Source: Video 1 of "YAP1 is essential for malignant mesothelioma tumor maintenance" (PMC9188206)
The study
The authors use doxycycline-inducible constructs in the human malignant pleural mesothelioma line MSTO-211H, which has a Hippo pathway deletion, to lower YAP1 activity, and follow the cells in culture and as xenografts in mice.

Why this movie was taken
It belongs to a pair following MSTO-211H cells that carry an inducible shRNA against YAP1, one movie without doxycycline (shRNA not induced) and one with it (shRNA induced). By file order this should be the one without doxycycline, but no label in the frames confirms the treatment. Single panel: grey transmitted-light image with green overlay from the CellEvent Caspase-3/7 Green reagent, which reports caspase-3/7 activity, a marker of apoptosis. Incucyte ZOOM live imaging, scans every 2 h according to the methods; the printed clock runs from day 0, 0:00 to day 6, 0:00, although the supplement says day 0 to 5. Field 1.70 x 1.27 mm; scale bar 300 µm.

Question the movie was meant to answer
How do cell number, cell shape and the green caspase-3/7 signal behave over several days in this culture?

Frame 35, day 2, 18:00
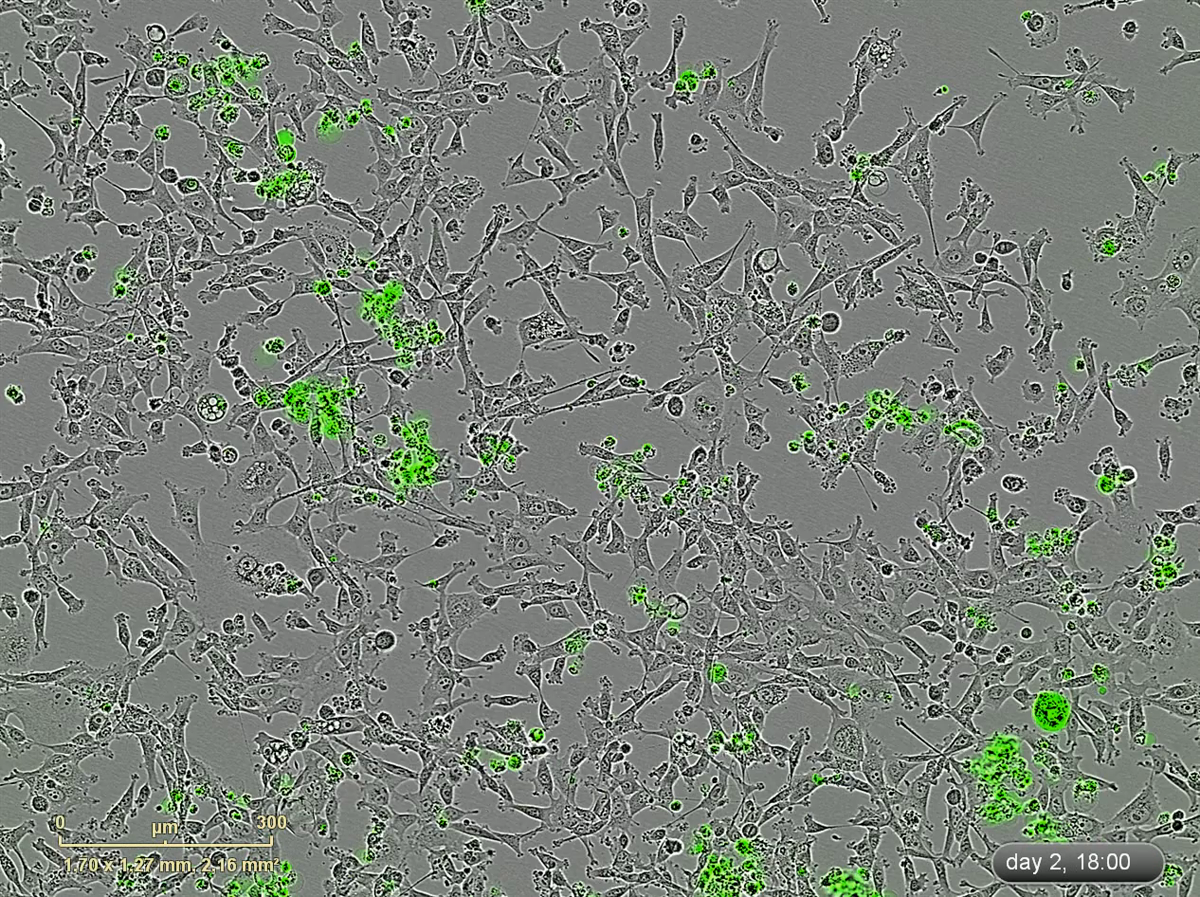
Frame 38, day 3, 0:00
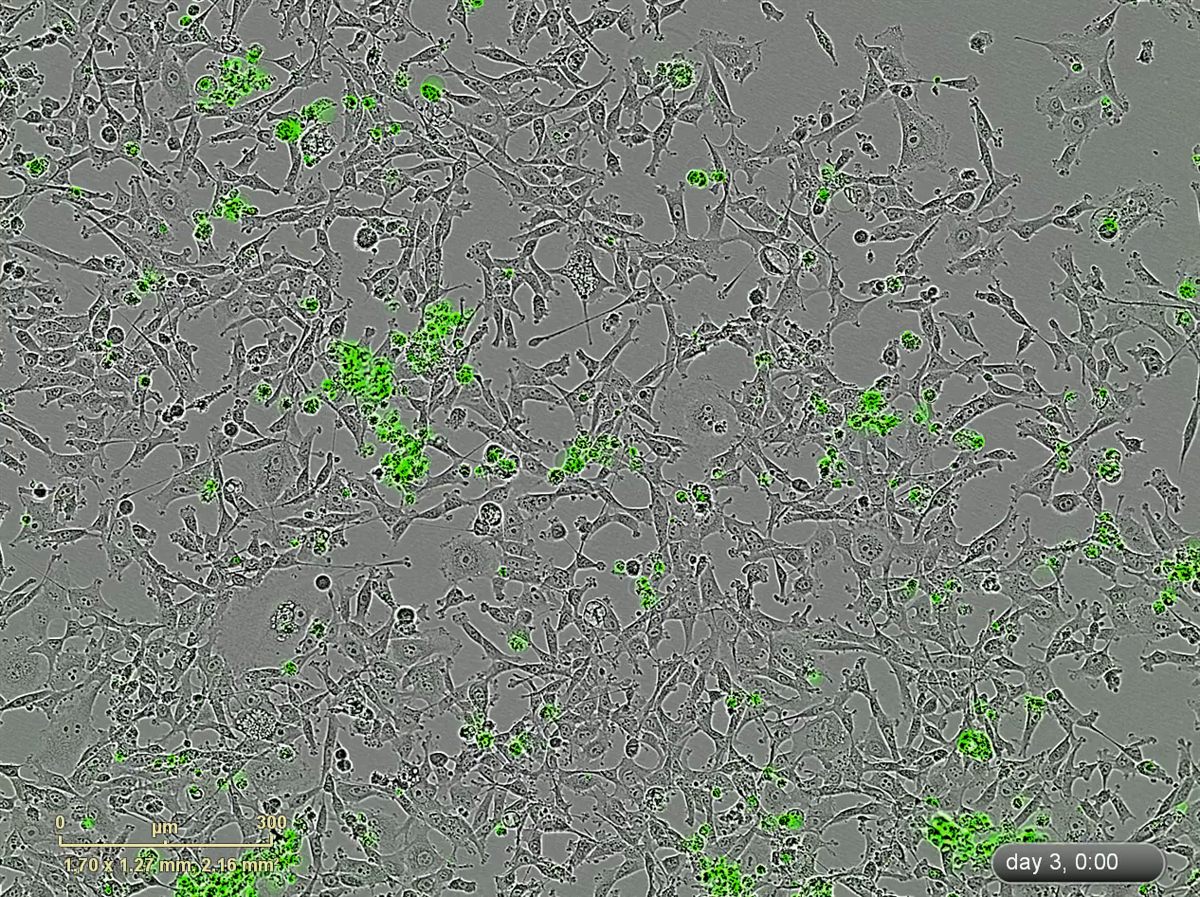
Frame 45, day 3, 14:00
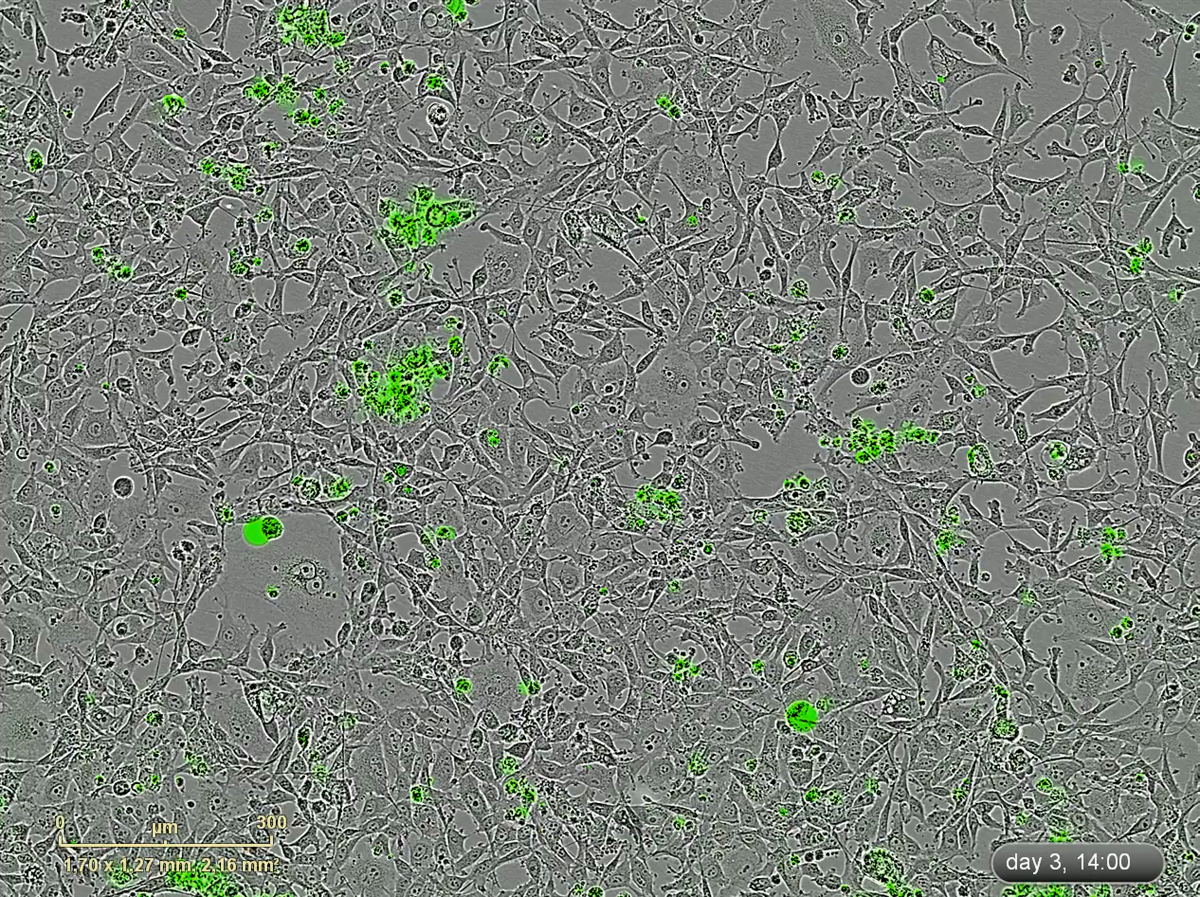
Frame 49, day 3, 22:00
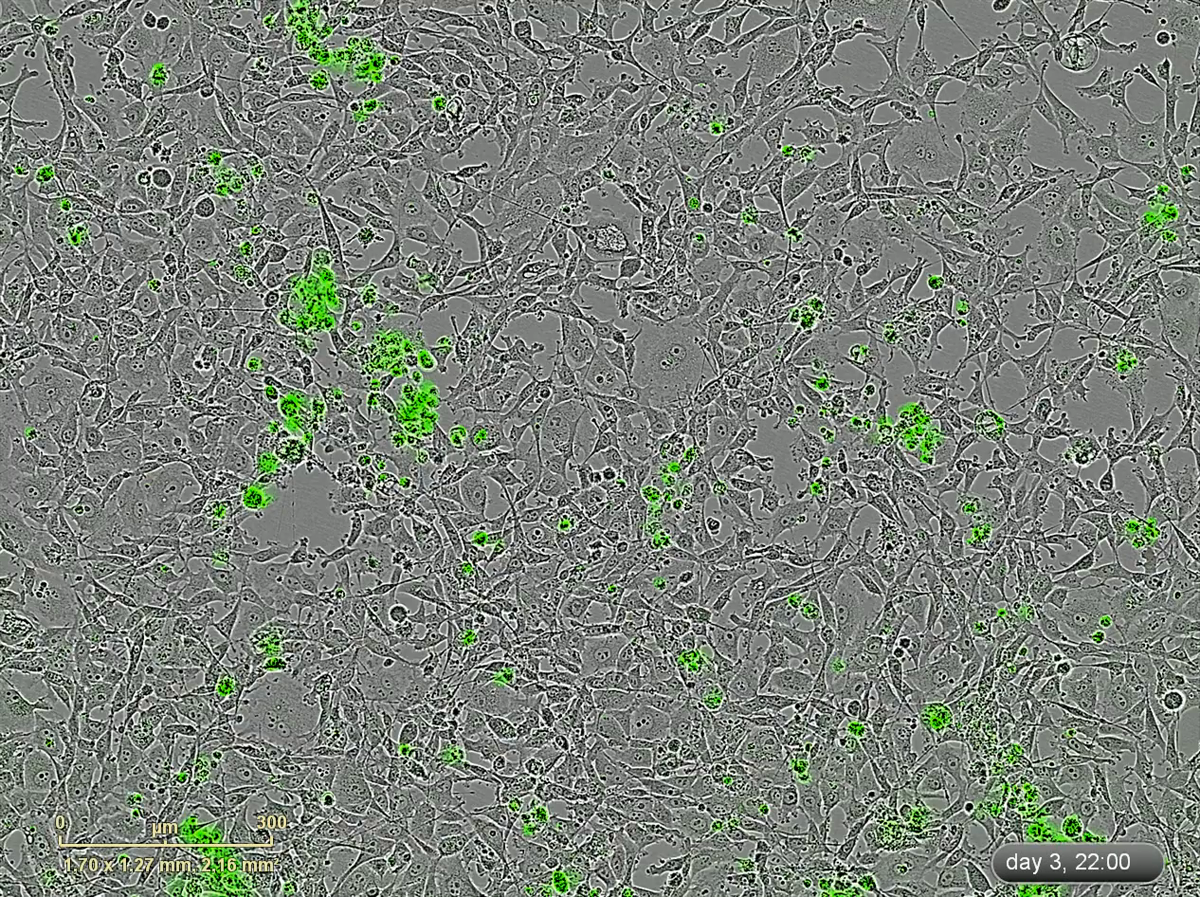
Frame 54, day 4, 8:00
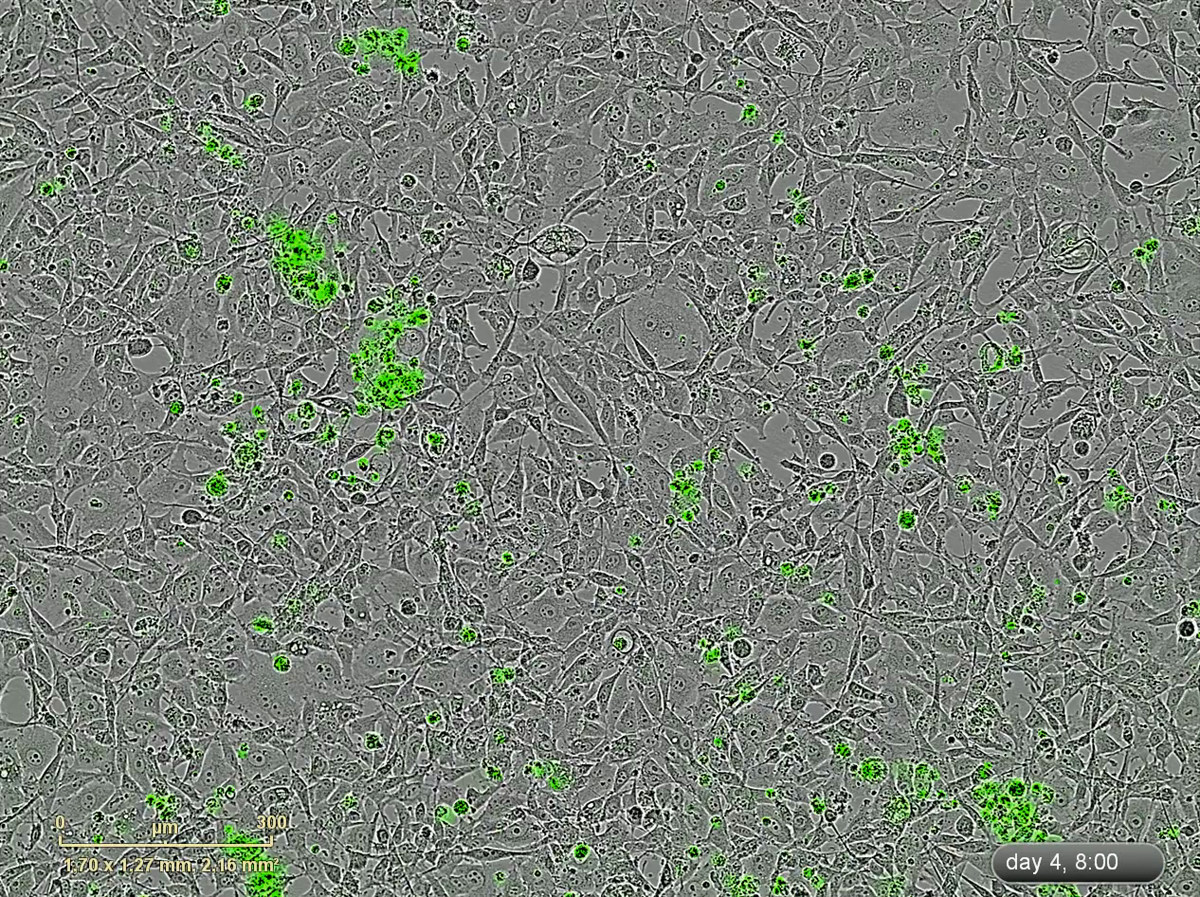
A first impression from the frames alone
A heavily vacuolated cell crawls and changes shape for over two days with little caspase-3/7 signal, then rounds into foam and breaks up while still negative. Seen: the cell holds many clear vacuoles, keeps long processes, displaces relative to neighbours, becomes lens-shaped by frame 54, is a round foamy body at frame 55 and a loose patch by frame 56. Reporter appears only later, in small bodies nearby that may not be its remains. Known: methuosis, caused by disturbed macropinosome traffic, gives such vacuoles and can kill without executioner caspases. Inference: a slow, non-apoptotic death route may run alongside apoptosis in this culture, and a caspase-only readout would miss it. Overloaded engulfment or tolerated stress are alternatives.

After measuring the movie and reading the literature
Foamy tumour cell lives two days; death unproven
In a mesothelioma culture, one large cell full of clear bubbles crawled for about 44 hours without the cell-death signal, but its silent death is not shown, because a similar cell nearby rounded into foam and then appeared to flatten again.

The tests that would decide this case cannot be run: the movie has no membrane-integrity or fluid-phase dye, and images are 2 h apart. The one test I could add weakens my own reading. At frame 57, 0.33 equally textured spots are expected by chance within the distance used to link the tracked cell.

The long life of the cell is real. One of one named cell is followed by eye through frames 31-54, about 44 h, spread and then crawling, with vacuoles that coarsen and become fine again. No pixel in its central disc passes the green threshold in 27 of 27 frames 31-57, while corpses in sampled frames reach 87-94 %. 'Over two days' is slightly too long.

Its end is not established. The foamy sphere of frame 55 becomes a loose patch at 56, carrying or touching small green bodies. A flat, vacuolated, non-green cell lies 47 px away at 57. It may be the same cell re-spread, or a neighbour. A vacuolated patch nearby is 10-28 % green at frames 58-63 and 0.1 % at 64, which a passing corpse or a lost link could also give.

A second cell in the same movie gives the best counter-example: foamy sphere at frame 42, spread at 43-45, rounded at 46-48 (0.13 chance matches for the 42-43 link). No pixel passes the threshold in 12 of 12 frames 37-48, though faint signal is present at 40-42; at 49-52, 24-76 % do. Green bodies lie next to it, so the signal may not be its own. Of two foamy spheres viewed in the doxycycline movie, one turned green (53.5 %) and one stayed mostly dark. Caspase-negative break-up was shown in 0 of 4 cells viewed.

So a parallel non-apoptotic death route is not supported, but nor is it excluded for this cell: I give it about 25 %, re-spreading about 50 %, apoptosis about 15 %. What fills the vacuoles, and any role of YAP1, are untested.

The source paper treats apoptosis as a population readout and shows day-0 and day-5 fields in Fig. 4D; no vacuole passage was found in text or supplement. The nearest known work shows that equal vacuolation can be lethal or tolerated in glioblastoma cells; methuosis is published in other mesothelioma lines, and transient vacuolation is reviewed. Only the unlabelled MSTO-211H time course is new. Its use is a caution: foamy rounding in sparse time-lapse should not be scored as death.

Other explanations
For the frame-55/56 event:
1. Methuosis-like or other caspase-independent death (about 25 %). For: foamy rounding, loose patch, no own reporter through 57, weak re-spread link. Against: flat vacuolated cell beside the spot at 57; rounding appeared reversible in the second cell; no permeability evidence.
2. Apoptosis scored late (about 15 %). For: green patch 58-63; switches from dark to green in 2 of the 3 other foamy cells viewed (main 48 to 49; doxycycline 38 to 39). Against: neighbouring or eaten corpses can explain the green; signal fades by 64.
3. Out of focus, detached or mitotic rounding with loss of identity (about 10 %). No division figure or daughters seen.
For vacuole origin (separate question, cannot tell): engulfed corpses, macropinocytosis and endolysosomal swelling are all open. The tracked vacuoles were not green at 31-57 and no ingestion was seen.
Mis-linking: about 10 % within 31-54; about 30-40 % for 54-58.
Reporter failure: unlikely; corpses in the sampled frames are strongly green.

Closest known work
NEAREST: PMC6335761 (opened by keyword). Glioblastoma cells: MOMIPP vacuolates, then cells round and lyse; MOPIPP vacuolates equally but cells stay attached and viable. Same: vacuolation separable from death. Differs: compound-induced, labelled.
PMC6764980 (opened): PFKFB3 inhibition gives vacuoles and methuosis in mesothelioma lines H28 and EMMeso. Same tumour type; differs: induced, tracer and TEM evidence.
PMC5342458 (opened): review; vacuolation can arise spontaneously and be transient or irreversible.
PMC4329815 (opened): methuosis review; caspase inhibitors do not protect.
PMC11542918 (opened): giant vacuole protects detached MCF-10A cells, lost on re-adhesion.
PMC10669708 (opened): senescent MCF7 engulfing cells keep a vacuole 12-15 h, it shrinks over another 15 h.
PMC9957731 and PMC8261248, opened: giant cancer cells; methuosis review.
LEFT AS NEW: only an unlabelled time course of one such cell, with a possible rounding reversal in another, in MSTO-211H.

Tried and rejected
Splicing: clock continuous over frames 50-74, only frame 75 repeats 74. Reporter failure: corpses reach 87-96 % green pixels in main-movie frames. Whole-frame and local registration: unreliable in a moving monolayer, some values implausible; no speed claimed. Chance-match test for links: supportive for the second cell (0.13), weak for the tracked cell (0.33). Origin before frame 30 and fate after frame 64: lost. Frequency with and without doxycycline: not counted. Searches on YAP-linked vacuolation and MSTO-211H engulfment: nothing close. A check returned no picture. My first draft gave re-spreading too much weight and methuosis only 12 %; both are changed.

